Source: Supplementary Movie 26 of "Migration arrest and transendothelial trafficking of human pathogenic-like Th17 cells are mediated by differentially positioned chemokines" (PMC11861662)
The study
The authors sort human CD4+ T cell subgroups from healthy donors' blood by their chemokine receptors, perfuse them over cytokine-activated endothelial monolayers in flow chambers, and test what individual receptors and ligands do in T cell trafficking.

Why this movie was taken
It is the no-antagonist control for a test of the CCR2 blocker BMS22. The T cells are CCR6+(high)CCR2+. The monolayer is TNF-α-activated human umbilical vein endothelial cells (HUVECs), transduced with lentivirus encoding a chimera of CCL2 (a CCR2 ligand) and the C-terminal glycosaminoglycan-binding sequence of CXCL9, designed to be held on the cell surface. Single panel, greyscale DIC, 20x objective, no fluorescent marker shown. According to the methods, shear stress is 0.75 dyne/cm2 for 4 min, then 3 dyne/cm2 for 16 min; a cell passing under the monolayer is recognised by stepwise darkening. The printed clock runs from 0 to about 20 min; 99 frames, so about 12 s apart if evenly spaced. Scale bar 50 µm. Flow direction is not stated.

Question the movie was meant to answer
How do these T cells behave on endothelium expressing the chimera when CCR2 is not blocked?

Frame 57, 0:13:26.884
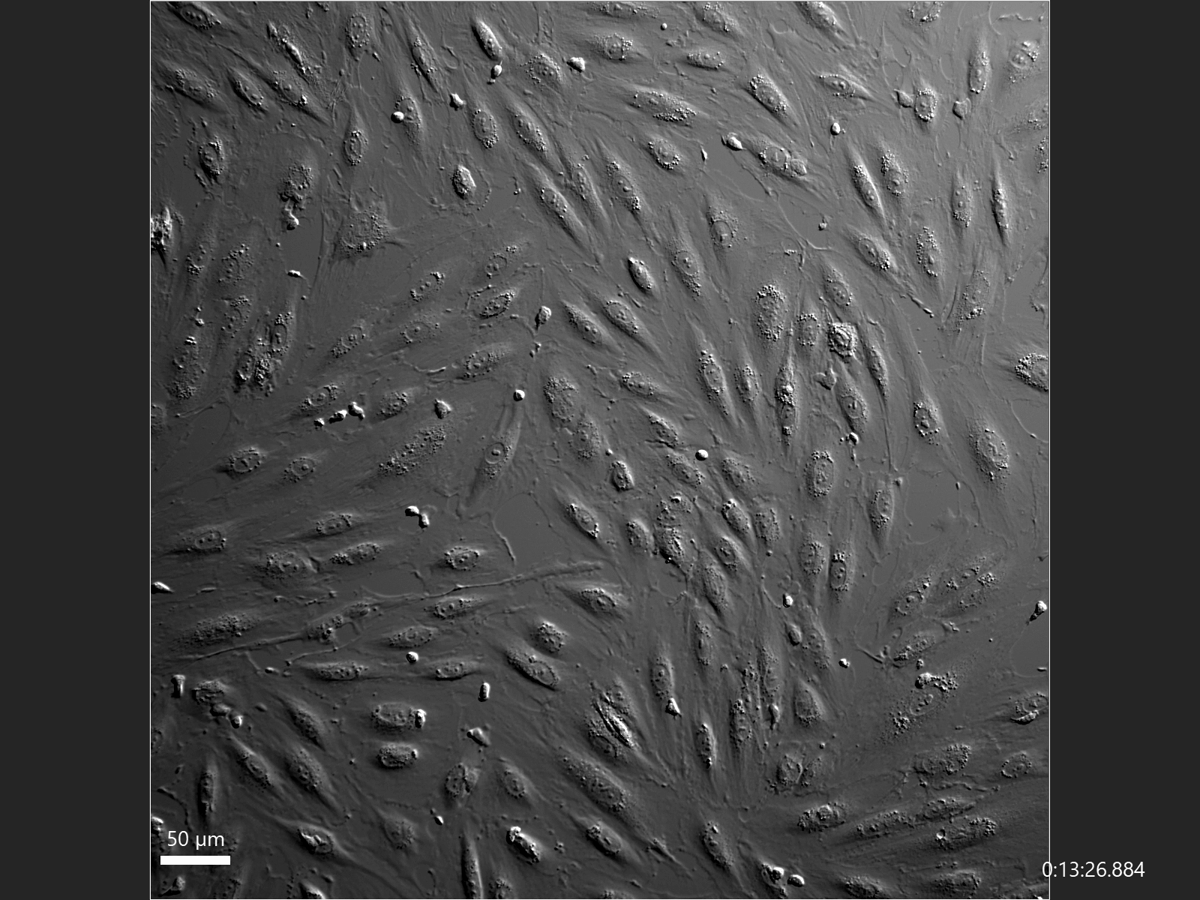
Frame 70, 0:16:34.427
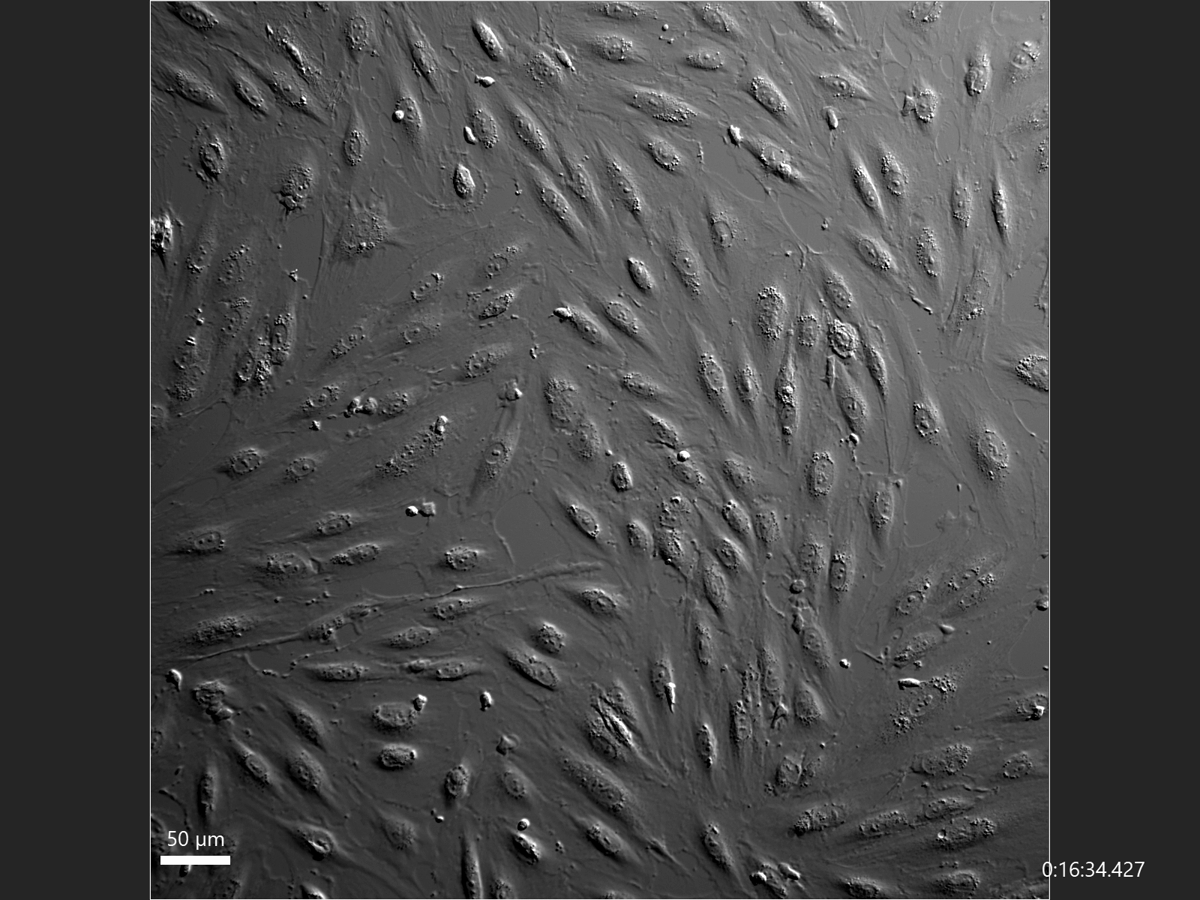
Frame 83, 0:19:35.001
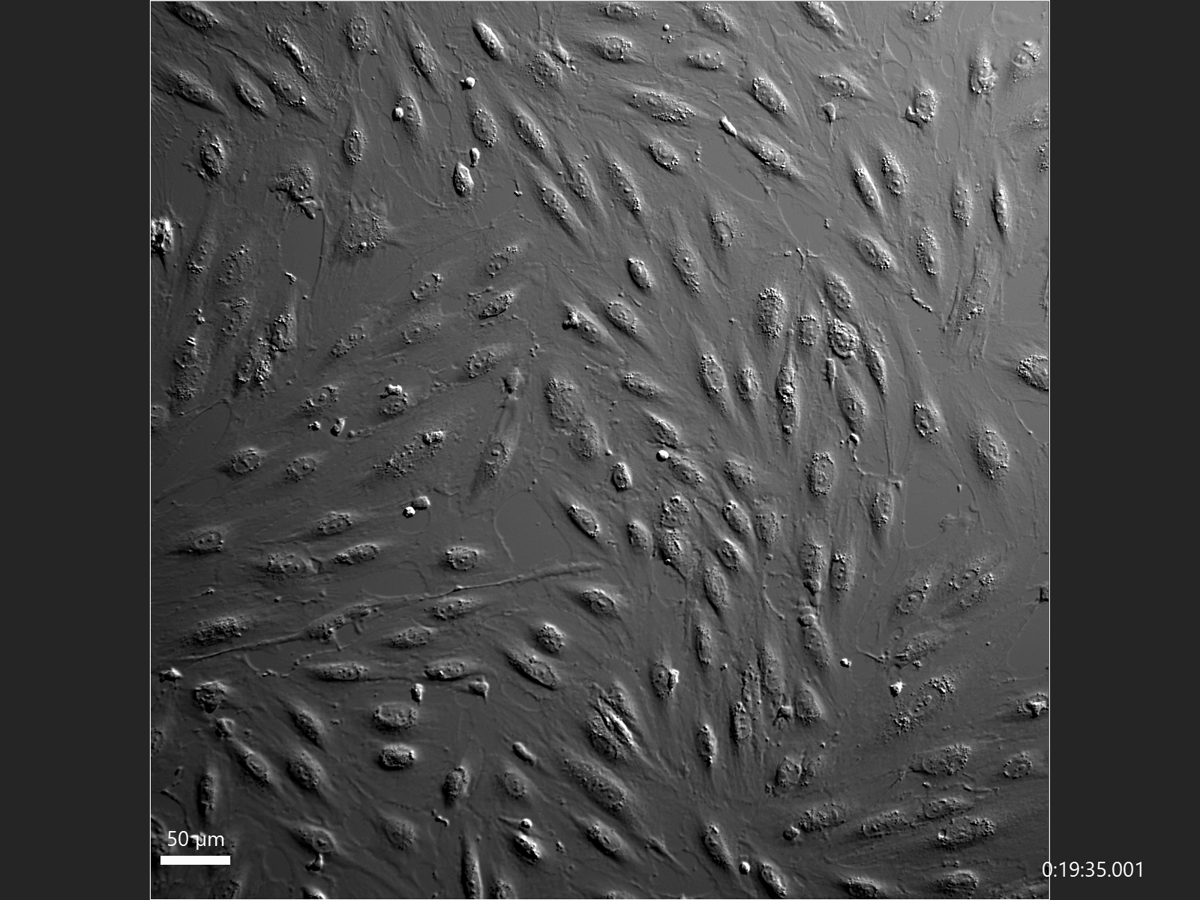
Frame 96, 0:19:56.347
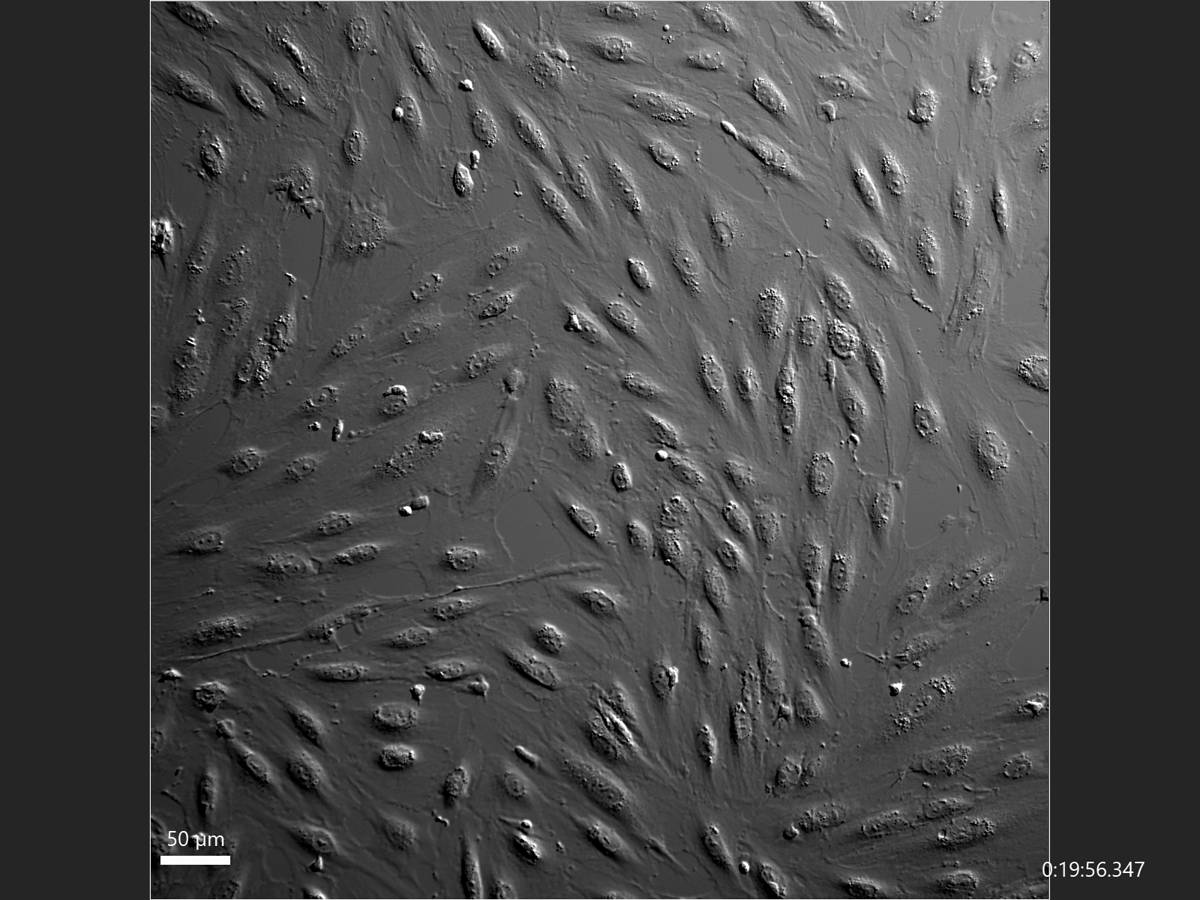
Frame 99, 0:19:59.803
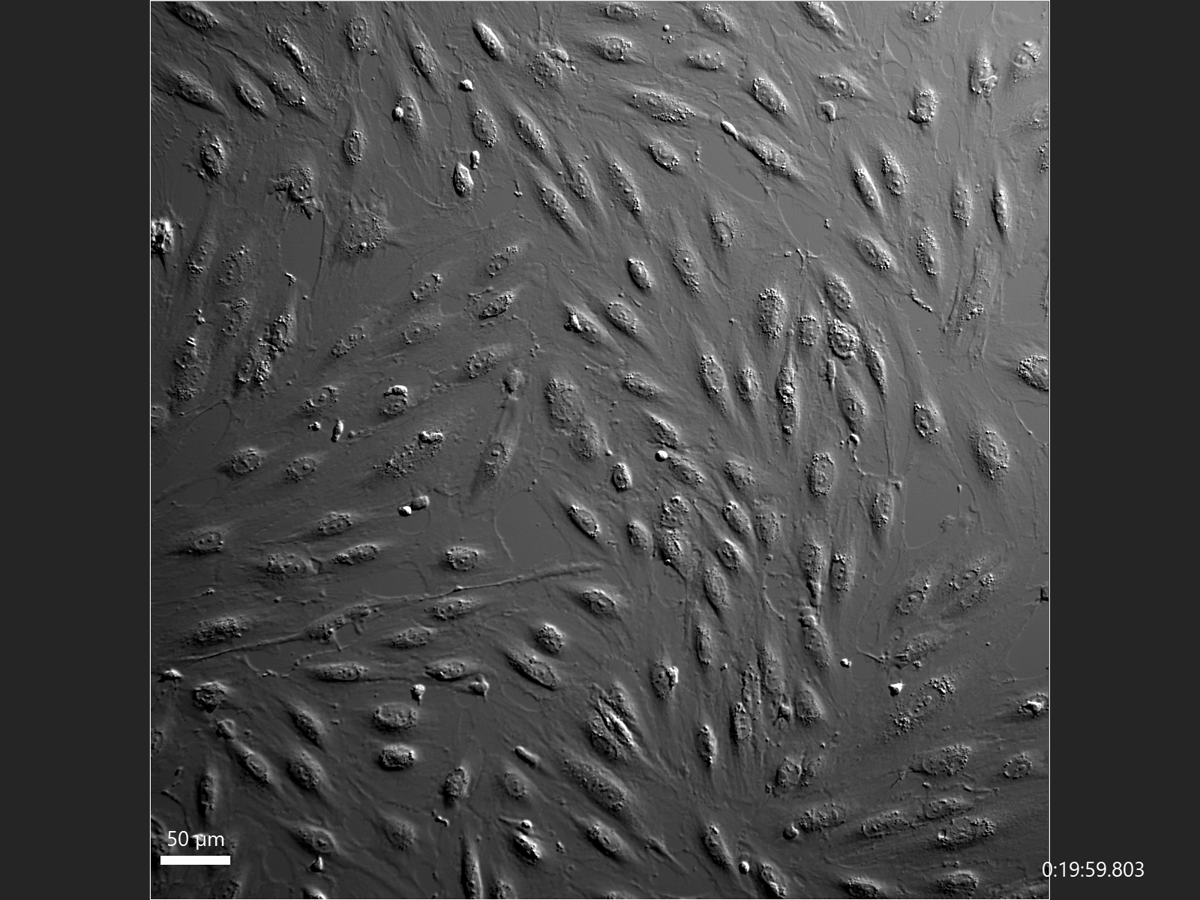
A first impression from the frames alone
A T cell loses relief, regains it, loses it again and ends as a brighter rod. Seen: a bright lobed T cell thins, becomes a dull oval, varies in relief over several minutes, and is a rod with a bright edge from about 19:35 to the end, while moving several tens of micrometres. Established: T cells can probe an endothelium and withdraw, and reverse passage has been described for leukocytes. Inference: this could be entry and re-emergence, repeated failed probing, or shape change of a cell that stays below. It matters because stepwise darkening is the assay's readout, and a reversible step would be miscounted at some time points.

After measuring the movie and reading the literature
A crossing T cell that only seems to return
One T cell appears to slip under the endothelial sheet and later to brighten again, but the brightening goes with its changing shape and angle in the side-lit image, and its optical bulk does not return to what it was on top.

The first reader saw a T cell lose relief, regain it, lose it and end as a bright-edged rod, and asked whether it had gone under the endothelium and come back. The deciding test, direct evidence of which side of the sheet the cell is on, cannot be run on this movie. Within that limit, the brightness changes are real in this one cell and a return to the top is not supported.

Followed from earlier, the cell crawls as a saturated, shadowed body until about 11:15 (frame 48). At frames 49-54 it is two-part, a bright lobe with a dull extension, as expected of a cell halfway through. It then elongates, spreads into a dull oval (frames 66-75), narrows and ends as a rod. From frame 57 to 99 it moves about 38 µm.

DIC brightness reports the slope of optical thickness along one axis, so a narrow cell lying across that axis looks bright, and a flat or rounded one dull, at the same depth. I estimated the axis at about 42 degrees. Optical height falls from 545-638 (frames 40-47) to 266 (frame 65) and stays at or below 404 afterwards, while raw edge brightness climbs almost back to saturation. The bright-side integral is at least 644 on top and about 460 in the final rod, with the gap present at three assumed angles. Three of three neighbouring T cells judged on top stay at 565 or more.

Some measurements go against this. The dark-side shadow, the criterion used in published work, drops at frames 49-51, but at one angle it returns to on-top values at frame 71, and an on-top neighbour shows equally low values; it does not decide the matter here. The rod's dark edge is crisp. Height rises modestly late, and the lowest earlier on-top height, 442, is not far above 404.

The best reading is one drawn-out crossing followed by crawling beneath the sheet with changing shape. Prolonged partial entry is the main rival. Published DIC with interference reflection shows the same crossing and flattening with the side established. One cell in control Movie 24 is a weak parallel; Movies 25 and 27 were only looked at, and no frequency with or without BMS22 was measured.

The paper scores crossing by stepwise darkening and plots counts in Fig. 7c, where some crossing persists. I found no mention of reversal in the passages searched. The modest lesson is that raw brightness at one time point can mislead.

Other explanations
Entry and full re-emergence on top: about 5%. For: raw brightness recovers and a crisp dark edge appears. Against: bright-side integral 450-460 versus at least 644 on top for the same cell and at least 565 in 3 of 3 reference cells; no lobed saturated form returns.
Prolonged or repeated partial entry, never wholly under or only late: about 12%. For: drawn-out crossing (f49 to about f65), relief rising at f62-64, dark-side rise at f71, late height gain. Against: no return to the on-top bright-side level.
Crawling inside an endothelial cell (described for liver endothelium, PMC5321563): not separable by DIC; counted with the best explanation.
Focus, drift or clipping: about 1%. Global measures steady; clipping lowers on-top values, so it works against my reading rather than for it.

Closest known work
Nearest: PMC5810271 (opened): by DIC plus interference reflection, T cells cross TNF-treated endothelium, lose peripheral dark shadows, show shadow on one side while half-crossed, then flatten and crawl beneath. Same sequence; they establish the side, this movie cannot. Left as new: only that raw DIC relief can swing after dulling in one cell, an expected optical effect.
PMC4800500 (opened): same DIC criterion for T cells on and under endothelium, validated by interference reflection.
PMC5869018 (opened): same HUVEC assay and stepwise darkening, migration underneath confirmed by confocal; no reversal in passages read.
PMC5321563 (opened): lymphocytes crawling inside liver endothelial cells.
PMC6527389, PMC12523990 (search abstracts only): CD4+ T cell crawling on HUVECs; monocyte reverse crossing.

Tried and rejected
Dark-side shadow as evidence of side: first taken as a one-step, lasting loss; rejected after an on-top reference cell gave equally low values and the target rose to 445 at 30 deg. Raw maximum and peak-to-trough: clipped and orientation-dependent. Segmentation from f84 in a check merged with a neighbour; shapes at f94, f98 and f99 in a check were truncated. One reconstruction run printed nothing and was redone. Saturated-blob height reference included debris or endothelial granules. The Movie 24 rod is not a clean on-top control. The second crossing cell of the pair near x420,y520 dulls visibly, but its late integral is contaminated by its bright partner, so it is not used.

